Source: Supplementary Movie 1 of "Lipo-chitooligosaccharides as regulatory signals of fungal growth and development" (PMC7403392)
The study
The authors test many fungi for lipo-chitooligosaccharides (LCOs: short chitin chains carrying a fatty acid, known as signals between microbes and plants). They also add synthetic LCOs, plain chitin oligomers or fatty acids to several fungi and examine the cultures.

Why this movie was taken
It belongs to the tests on the yeast Candida glabrata. Cells from an overnight culture were resuspended at 10^6 per ml in RPMI 1640 medium with 10^-8 M sulfated C18:1 LCO (label "C18:1 Sulfated") and kept in a chambered coverslip at 37 °C with 5% CO2. Single-panel bright-field time-lapse on an inverted microscope; no fluorescent marker, so grey levels are only optical contrast. The methods give one image every 10 min over 12 h, which fits the 73 frames; no clock is printed. Scale bar 50 µm. The authors overlaid two fixed labels with red arrows, "Swollen Cells" and "Pseudohyphae" (elongated yeast growth forms); they stay in place throughout, so judge at each time what is at the arrow tips.

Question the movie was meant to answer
What happens to the number, arrangement, size and shape of the yeast cells over time in this treatment, and when and where?

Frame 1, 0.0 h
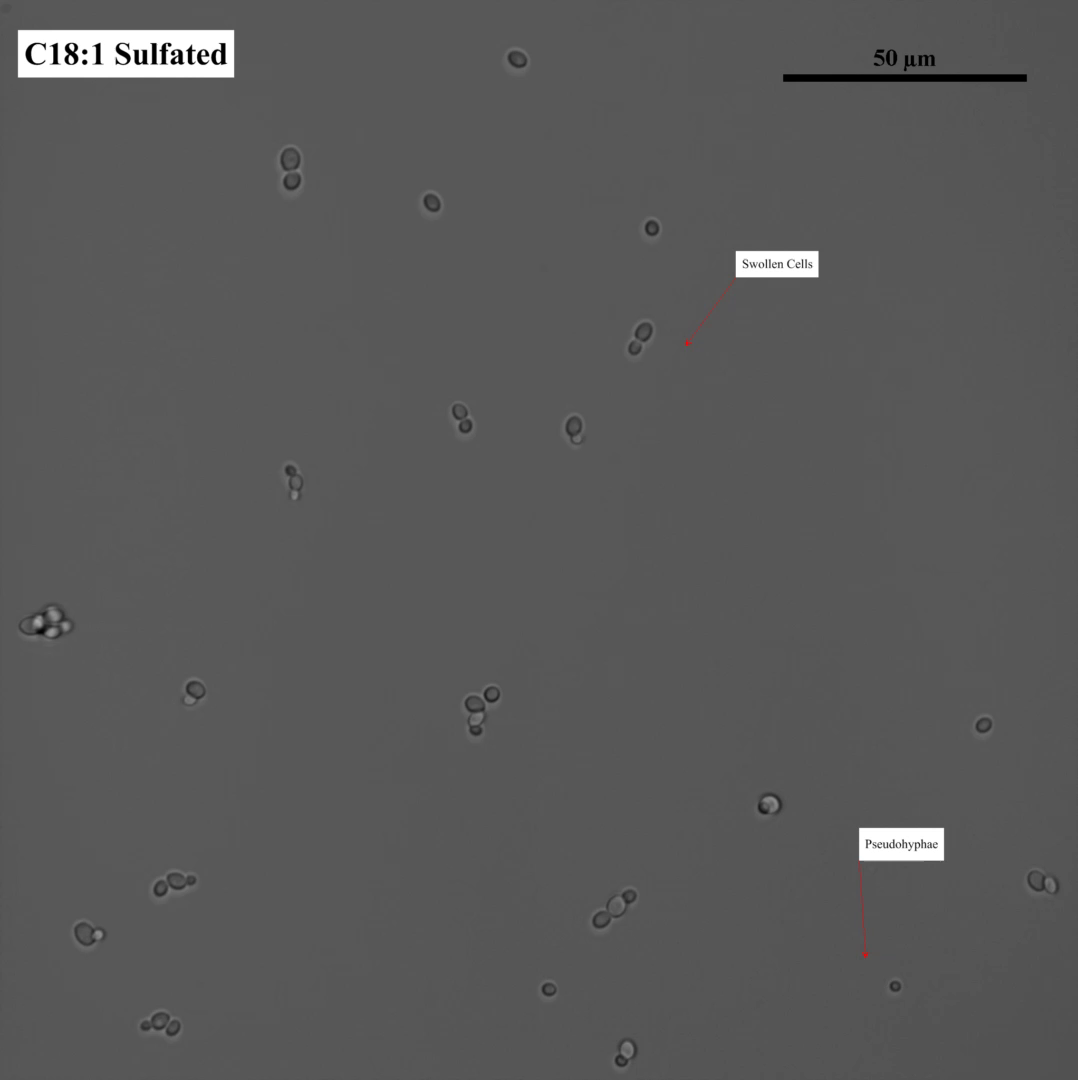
The system is *Candida glabrata*, a haploid yeast closely related to baker's yeast that normally multiplies by budding. A mother cell directs wall synthesis to one site and a daughter swells there. A chitin-rich septum then closes the neck, and enzymes digest it so the two can part. If growth stays polarised for longer and separation fails, elongated cells remain joined as pseudohyphae; in other work this species forms these only under certain conditions, and true hyphae are not typical. The experiment asks whether a sulfated C18:1 LCO at 10^-8 M shifts that programme, although fresh RPMI, 37 °C and CO2 could each change growth too, and this movie alone has no untreated comparison.

At the start the population is sparse and in ordinary yeast form: roughly 45 round to oval cells, mostly 2–5 µm long, lie scattered as about 20 singles, mother–bud pairs and short groups, plus one compact clump. Unequal partners, such as a large oval cell with a small bud, suggest that some cells entered the chamber mid-cycle or had not separated from their daughters. Some buds look brighter, probably because they sit at another focal height. Both arrow tips point to empty medium, so no swollen cell or pseudohypha is present there yet.

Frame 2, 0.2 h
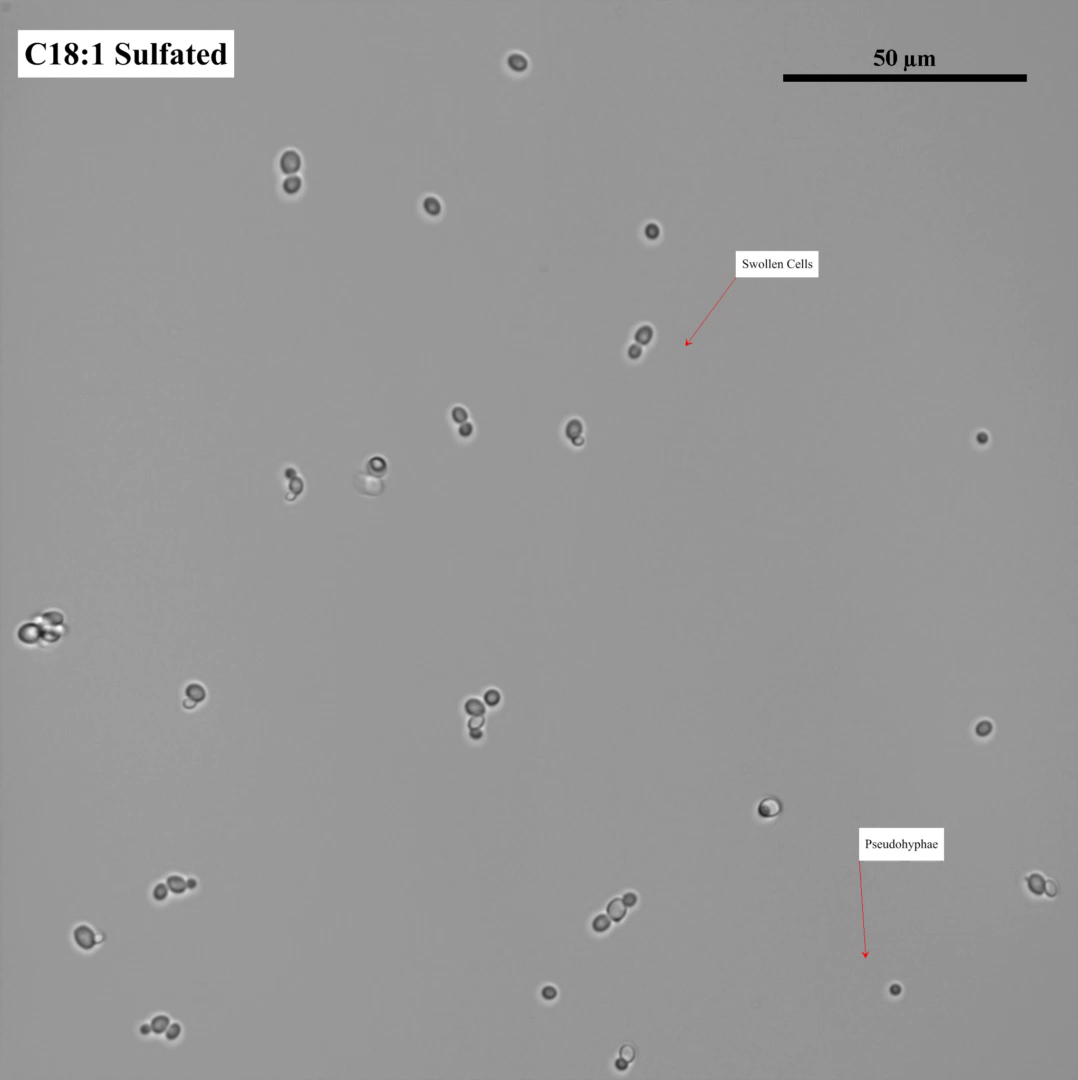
The population is still in the lag before growth. Cells from an overnight culture have mostly used up their nutrients, and after transfer to fresh RPMI they probably need time to rebuild ribosomes and re-enter the cycle before they can bud. Ten minutes is also short compared with a budding cycle, so the lack of measurable enlargement, new buds or separation in the cells already present is expected and says nothing yet about the LCO.

The field gains a small single cell on the right and a blurred group of about two cells near the left-centre triplet. Both appear fully formed in what was empty medium, so they most likely sank or drifted in from the suspension and were not born here. The clump at the left edge has shifted its packing slightly, as loosely settled cells can. Buds that looked bright now show as pale outlines, which supports focal height as the cause. Both arrow tips still point to empty medium.

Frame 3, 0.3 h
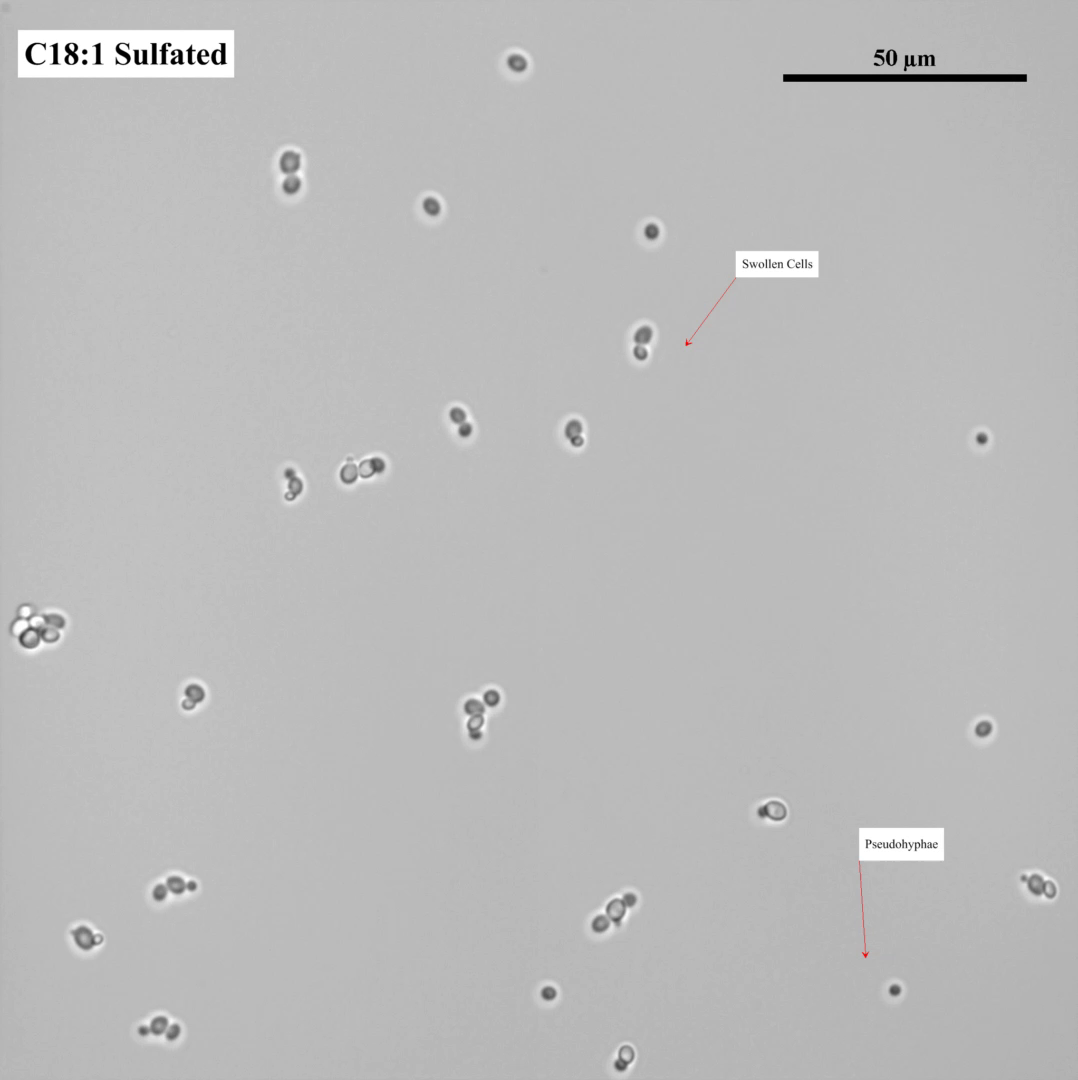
Some cells now seem to be leaving the lag and starting new buds. Small knobs, about 1 µm wide, mark mother cells in the upper-left pair, the pair at the lower left, the diagonal trio and the pair at the far right, where a slight point was already visible at 0.2 h. Early budding like this fits polarised wall growth at a chosen site, probably as fresh nutrients let G1 cells pass the commitment step. My earlier note therefore probably overstated the lag, although slight focus changes could also expose existing buds, so persistence and enlargement are the test.

Other changes are settling: the blurred group now lies flat as a short chain with a tiny bud, and the large cell near the pseudohyphae label has tipped to reveal a small partner behind it. The left clump shows extra bright cells, more likely arrivals or repacking than births. Cells remain round to oval, with none at either arrow tip, so no LCO-specific change of form is visible.

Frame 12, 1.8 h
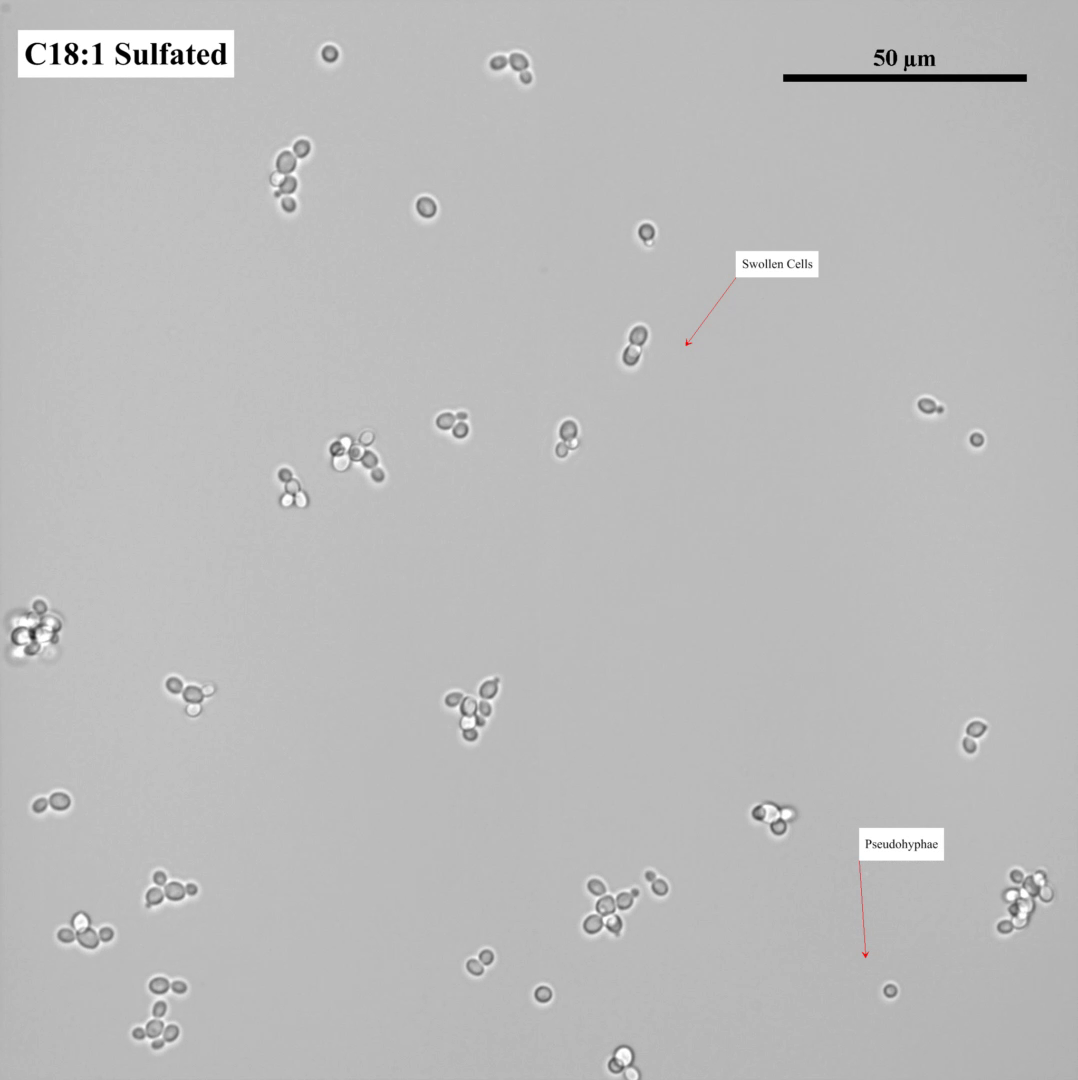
The yeast has clearly left lag and is multiplying by budding. Three knobs I could only suspect at 0.3 h, on the upper-left pair, the lower-left pair and the diagonal trio, have enlarged into daughters, most of that within about an hour. This supports true polarised growth over a focus effect; the far-right knob is now hidden in a larger cluster. Cell bodies have roughly doubled to about 100, though several new singles and pairs, and part of that far-right cluster, appeared in empty medium and are settlers.

Some mothers are already budding again: one left of centre completed a bud by 1.3 h and started another by 1.7 h. Daughters mostly stay against their mothers, so pairs become small rosettes, probably because septum digestion lags behind budding. Cycles are unsynchronised: the small cell left of the swollen-cell label has only just budded, while several singles remain unbudded and may still be below the size needed to commit.

Daughters remain oval and both arrow tips are empty, so this looks like ordinary yeast growth, probably driven by fresh medium.

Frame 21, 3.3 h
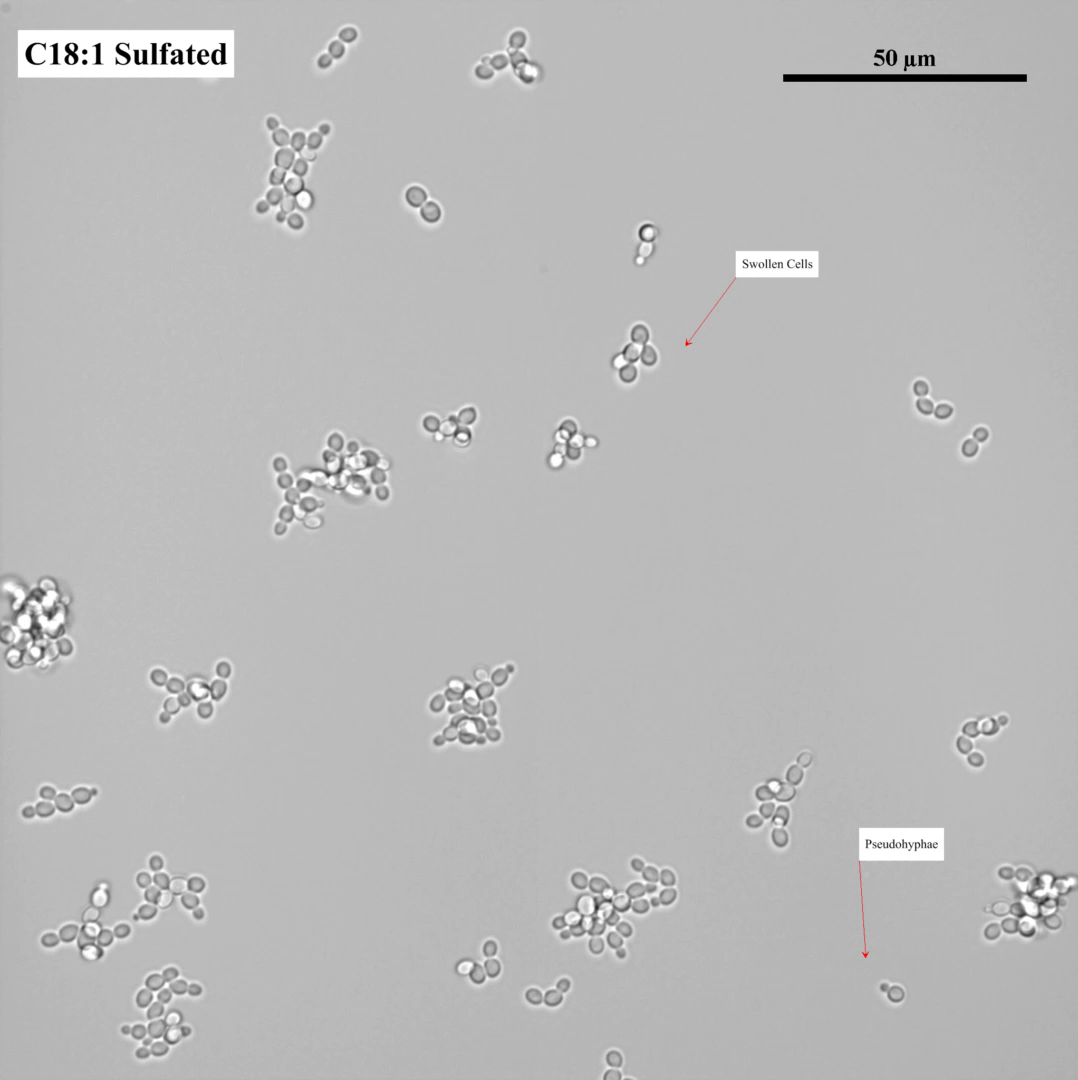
The yeast is now in rapid proliferation: cell bodies have roughly doubled again, to about 200 or more. No isolated newcomers appear, so settling has largely stopped and budding accounts for most of the rise, though tilted groups lying flat above the pseudohyphae label and at the top also expose hidden cells. The pair near the left edge buds by 2.0 h, has a nearly full-sized daughter by 2.7 h and carries new buds at 3.0 h, implying a cycle near one hour.

Daughters stay attached and often bud away from their birth junction, so rosettes open into short branched chains, and neighbouring groups left of centre now touch. Delayed separation is shared with pseudohyphae, but elongation is not: cells remain mostly oval, and both arrow tips are empty.

The singles present at 1.8 h have all budded, the one below the pseudohyphae label last. One was large, so slow recovery probably explains some delays better than my size idea.

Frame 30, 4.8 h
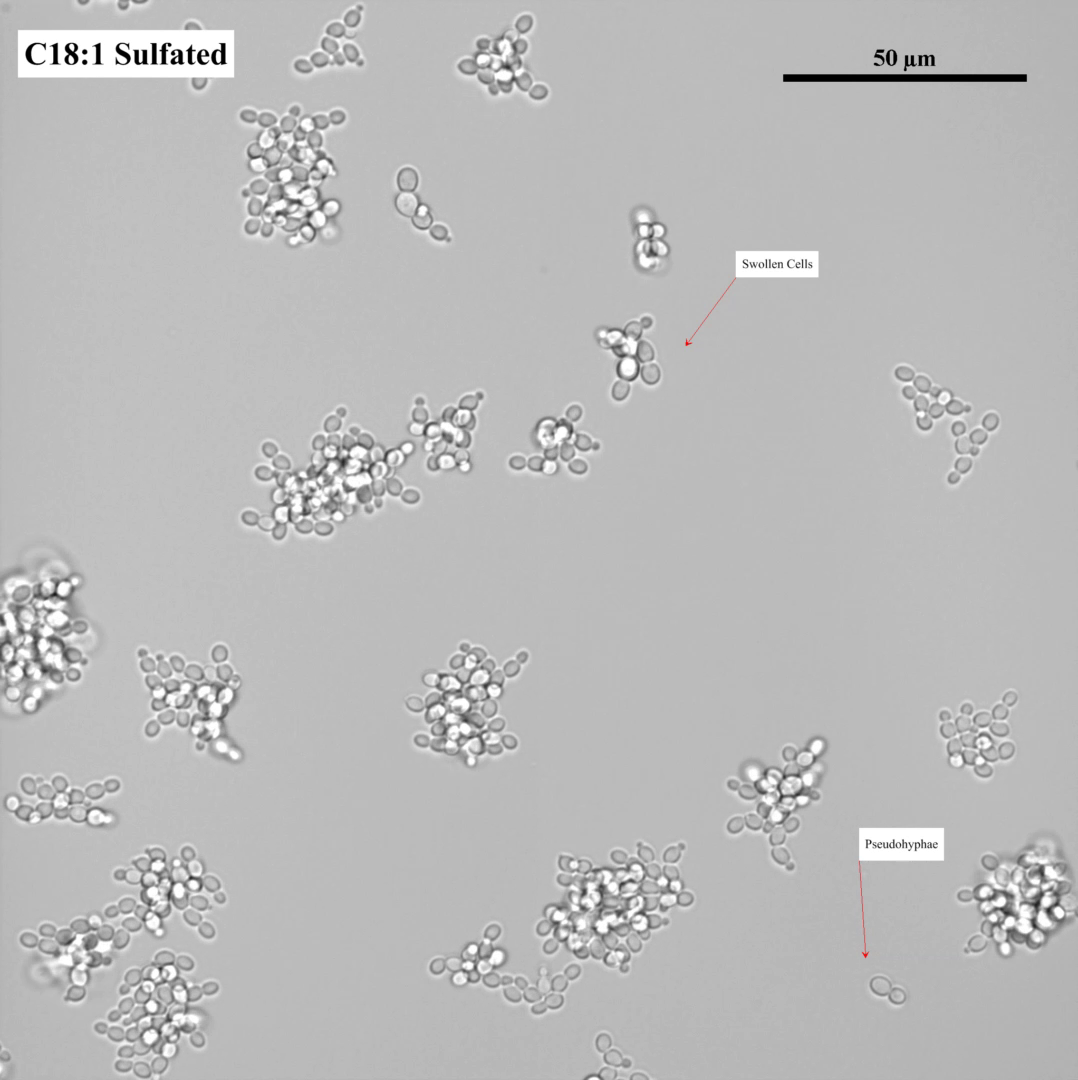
The yeast keeps multiplying by budding, and body number roughly doubles again to at least 400, though overlap now hides many cells. Doubling over about 1.5 h means the one-hour cycle I inferred from one pair does not describe the whole population.

Daughters still remain with their mothers, so rosettes become compact colonies whose centres pile upward. Bright, blurred bodies over the left-edge clump support stacking, although a focus shift near 4.0 h exaggerates brightness. The two lower-left rosettes join through outgrowing chains, as do two small groups at the bottom, so the larger masses are no longer single clones.

Growth is uneven. Below the pseudohyphae arrow the newborn reverses the usual size order of a budding pair: she draws level with her 3.3 µm mother by about 4.5 h and is now larger, about 4 by 4.5 µm, while the mother stays the same size and neither cell buds. Two large cells at upper centre bud late and one reaches about 5 µm, as does one cell beside the swollen-cells arrow. Probably these cells gain volume while division lags, making them candidates for later swelling. Elsewhere cells stay oval, and both arrow tips remain empty.

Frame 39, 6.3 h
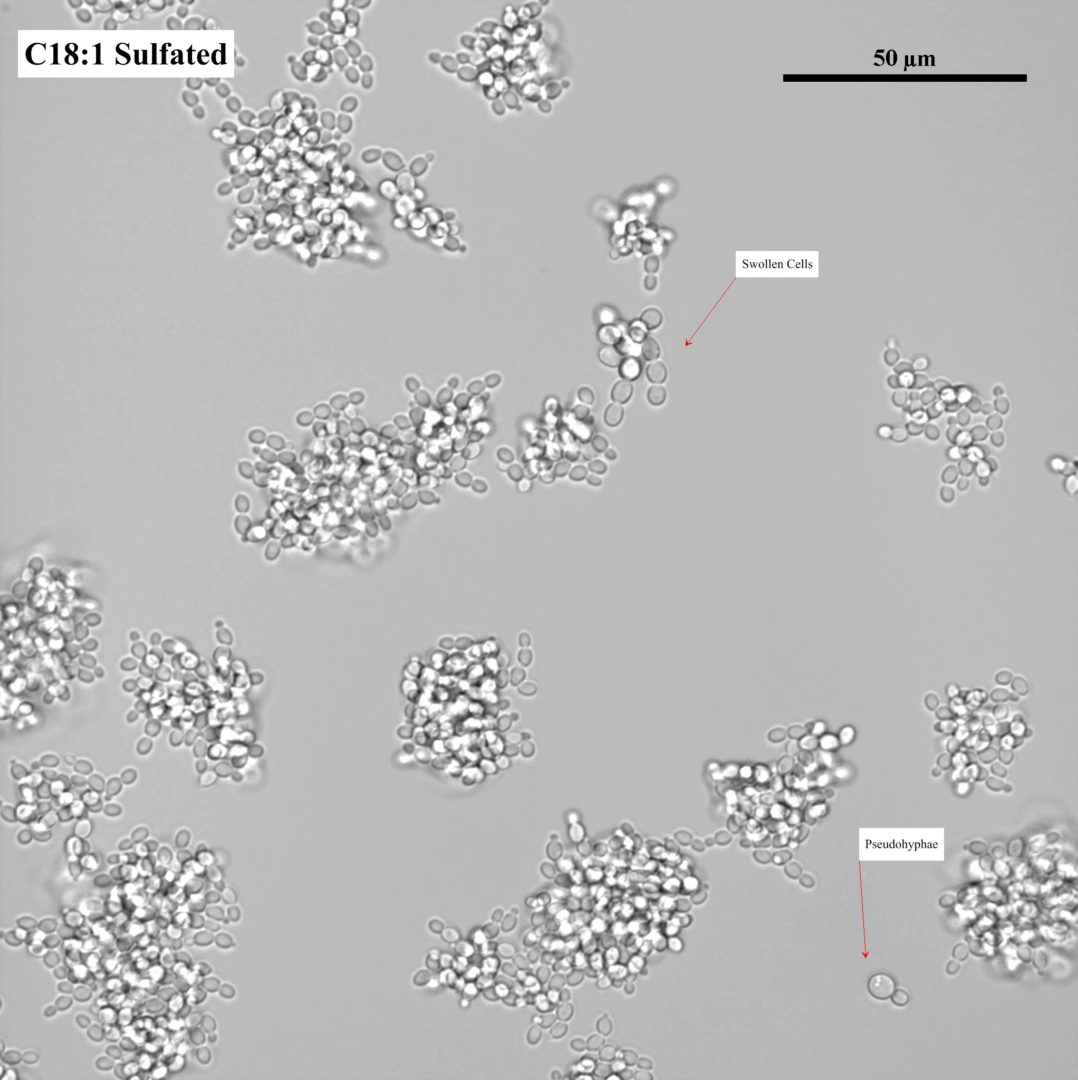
The yeast now shows two different growth behaviours. Most cells keep budding without separating: colonies widen and pile up too deeply for a reliable count, and rim buds push outward until neighbours touch. The three lower-left colonies merge, and the chain above them swings a branch downward and meets them by about 6.0 h. Rim cells stay oval, so these links are ordinary budding chains.

The daughter born below the pseudohyphae arrow at about 3.3 h instead swells from about 4 to 5.6 µm across and rounds up, while the small mother that produced her stays near 3.4 µm and neither cell buds. Swelling therefore belongs to the newborn, and the founder has made only this one bud in over 6 h. The daughter's wall is probably expanding evenly while her cycle lags, perhaps with vacuole enlargement. The group beside the swollen-cells arrow adds only a few cells, several 4–5 µm long, and approaches the still-empty tip. Swelling in so few cells suggests individual differences, and an LCO cause remains untested here.

The large upper-centre cells have since produced a cluster of normal-sized daughters, which weakens my prediction that they would swell.

